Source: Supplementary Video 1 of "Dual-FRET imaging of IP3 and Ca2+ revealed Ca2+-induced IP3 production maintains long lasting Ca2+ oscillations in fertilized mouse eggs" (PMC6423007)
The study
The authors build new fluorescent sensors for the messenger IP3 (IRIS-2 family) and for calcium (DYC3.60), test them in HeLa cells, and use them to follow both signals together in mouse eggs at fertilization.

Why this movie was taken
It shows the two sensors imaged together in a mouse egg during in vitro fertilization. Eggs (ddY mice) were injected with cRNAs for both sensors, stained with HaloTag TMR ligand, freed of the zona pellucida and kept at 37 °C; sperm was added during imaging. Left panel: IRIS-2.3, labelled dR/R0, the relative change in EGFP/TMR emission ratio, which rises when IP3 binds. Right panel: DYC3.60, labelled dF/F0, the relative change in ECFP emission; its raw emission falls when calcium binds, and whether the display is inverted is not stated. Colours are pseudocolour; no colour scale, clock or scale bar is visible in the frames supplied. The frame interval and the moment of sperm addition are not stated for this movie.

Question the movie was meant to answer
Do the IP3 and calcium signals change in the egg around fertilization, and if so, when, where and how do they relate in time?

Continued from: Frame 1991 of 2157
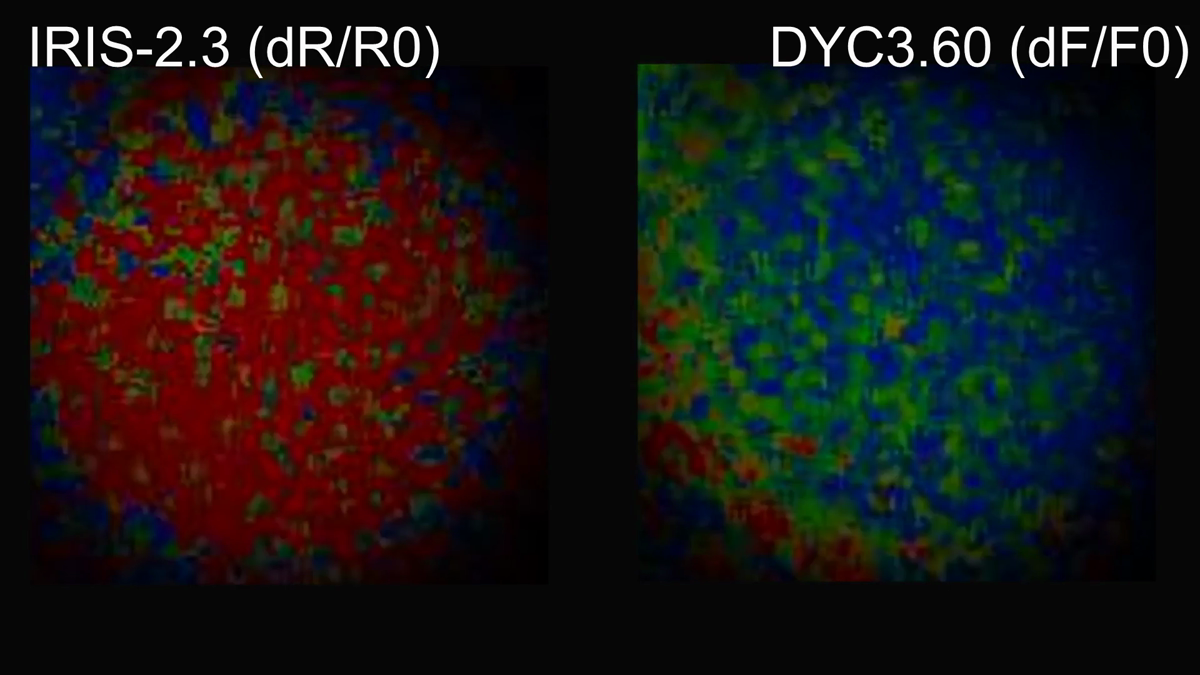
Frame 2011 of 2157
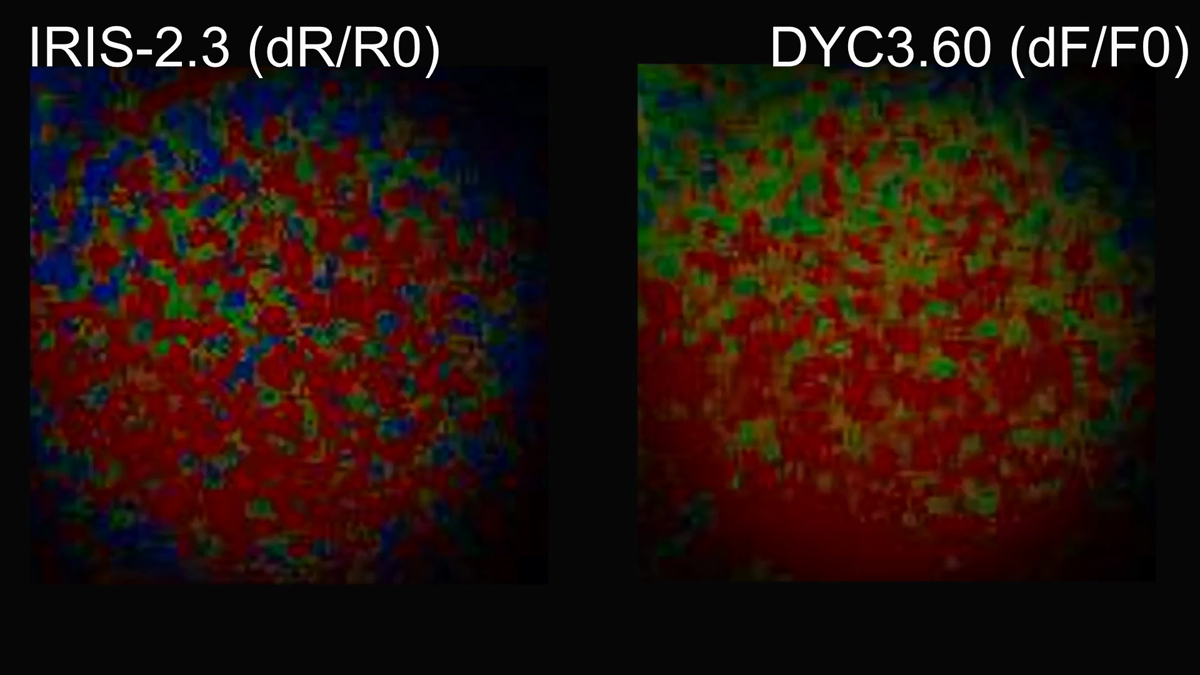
The egg is probably ending its ninth calcium spike, with clearance into the endoplasmic reticulum and across the plasma membrane overtaking release. DYC3.60 creeps back patchily over much of the cell, then crosses most of the remaining distance in one fast step and holds. The spike lasts about 20 frames from full displacement, the shortest so far and well below the 36 of the fourth. Release is therefore shutting off sooner, or clearance has grown stronger. The lower recovery along one side follows the old lopsided baseline, not a recovery wave.

IRIS-2.3 peaks about two samples after the whole egg is displaced, while DYC3.60 is already creeping back. It stays high through the creep, thins around the fast step, and keeps thinning after DYC3.60 has levelled, leaving a patchy elevation. Calcium therefore starts falling while IP3 is still high, so store depletion or receptor inactivation probably begins to close the spike. IP3 then drains as calcium-stimulated phospholipase C slows and enzymes remove it, though slow sensor unbinding could add to this lag. The order, calcium peak first and IP3 peak shortly after, matches the last several spikes.

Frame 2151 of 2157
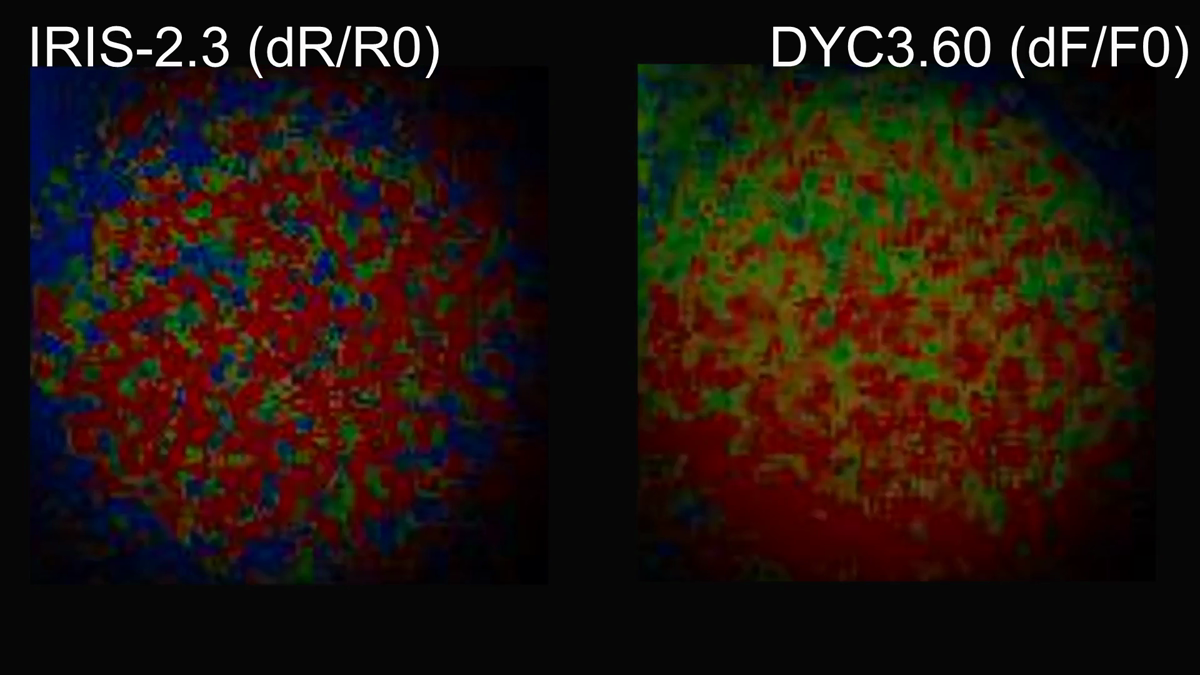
The egg is probably between its ninth and a tenth calcium spike, refilling its endoplasmic reticulum while its IP3 receptors recover. DYC3.60 loosens slightly but steadily, as in every earlier pause. With an uninverted display this fits resting calcium creeping up toward the next spike. Slow bleaching may add to it, but cannot explain why earlier creeps reset after each spike. Recent spikes began about 210 frames apart, so the next would fall just beyond this movie; its absence does not mean the oscillator has stopped.

IRIS-2.3 stays raised and nearly level. IP3 is probably held at a permissive level by continuing phospholipase C activity, without a resolved build-up toward the next spike, although a drifting ratio could look the same.

Across the movie, the IP3 pulses grow with successive spikes and peak after calcium has begun to fall, which favours calcium-boosted IP3 production. In some late spikes IP3 also seems to rise just before the calcium drop, so the two may drive each other in a loop. Neither order proves cause, and the lead is no longer than one sample.

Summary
The egg probably behaves as a calcium oscillator started by sperm, though no sperm is visible. In other work, sperm phospholipase C zeta makes IP3, IP3 receptors release calcium from the endoplasmic reticulum, and pumps then clear it. With no clock, I give times as frame numbers; one sample is about four frames. If the display is uninverted, DYC3.60 shows nine calcium responses. The first is long, from about 245 to 385, with a slow rise, smaller oscillations on top and an abrupt end, as in other mouse eggs (PMC10741559). Eight short spikes follow, starting near 469, 649, 873, 1113, 1349, 1561, 1769 and 1977. They last about 20 to 36 frames, becoming shorter late on, and spacing settles near 210. Each recovers slowly and then abruptly. Between spikes DYC3.60 creeps toward the next drop and resets afterwards, which fits a slow pacemaker rise in resting calcium (PMC5891639). IRIS-2.3 is flat before the first response, rises during it, then climbs over successive cycles. Its pulses are near noise in the second and third spikes and about four to five times larger by the eighth and ninth.

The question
Largely answered for order within cycles, not for timing from sperm addition, which is unmarked. Calcium changes first at the start: DYC3.60 falls from about 245, while IRIS-2.3 rises only from about 285 to 305, though a smaller IP3 rise could be hidden. Calcium waves are caught at 249, 469 and 869, starting on one flank, and at 1977, crossing from the other side; other onsets fall between samples. IRIS-2.3 changes over most of the egg, with no resolved wave. From the fourth spike it peaks two or three samples after the calcium drop (885, 1361, 1777, 1993) and declines with or after calcium. It also rises about one sample before calcium fills the egg in the sixth, eighth and ninth spikes (1345, 1765, 1977), and weakly in the seventh, but not in the fourth or fifth. That lead could reflect sensors read one after the other. No slow IP3 climb times the late spikes. A feedback loop between calcium and IP3 fits best, but correlation cannot prove it.

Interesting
IP3 pulses grow while calcium drops stay similarly complete (compare 649 with 1769). Phospholipase C zeta may be spreading through the cytoplasm, and the start site moving from one flank to another (469 versus 1977) would fit. Moderate confidence in the growth, low in the cause, since the calcium display is clipped. Test by imaging tagged phospholipase C zeta with both sensors, beside an IP3-insensitive IRIS.

IRIS-2.3 stays higher between late spikes than early ones (2151 versus 496). Some IP3 may be retained, keeping receptors primed. Moderate confidence: steady acceptor bleaching is unlikely, because the signal is flat before the first response and flat or falling in late pauses. Test by blocking spikes with a calcium chelator.

Calcium recovery begins while IRIS-2.3 is still rising or high (1361, 1777, 1993). Store depletion or receptor inactivation may end release before IP3 runs out. Moderate confidence, as slow sensor unbinding could mimic this. Test with a store calcium sensor and IP3 uncaging late in a spike.

One flank responds fully at spike onset (1113, 1561) but draws back sooner, and before the seventh spike DYC3.60 briefly jumps the opposite way (1553). Egg contraction, a neighbouring egg or optical leak could contribute. Low confidence. Test with a calcium-insensitive volume marker and membrane tracking.

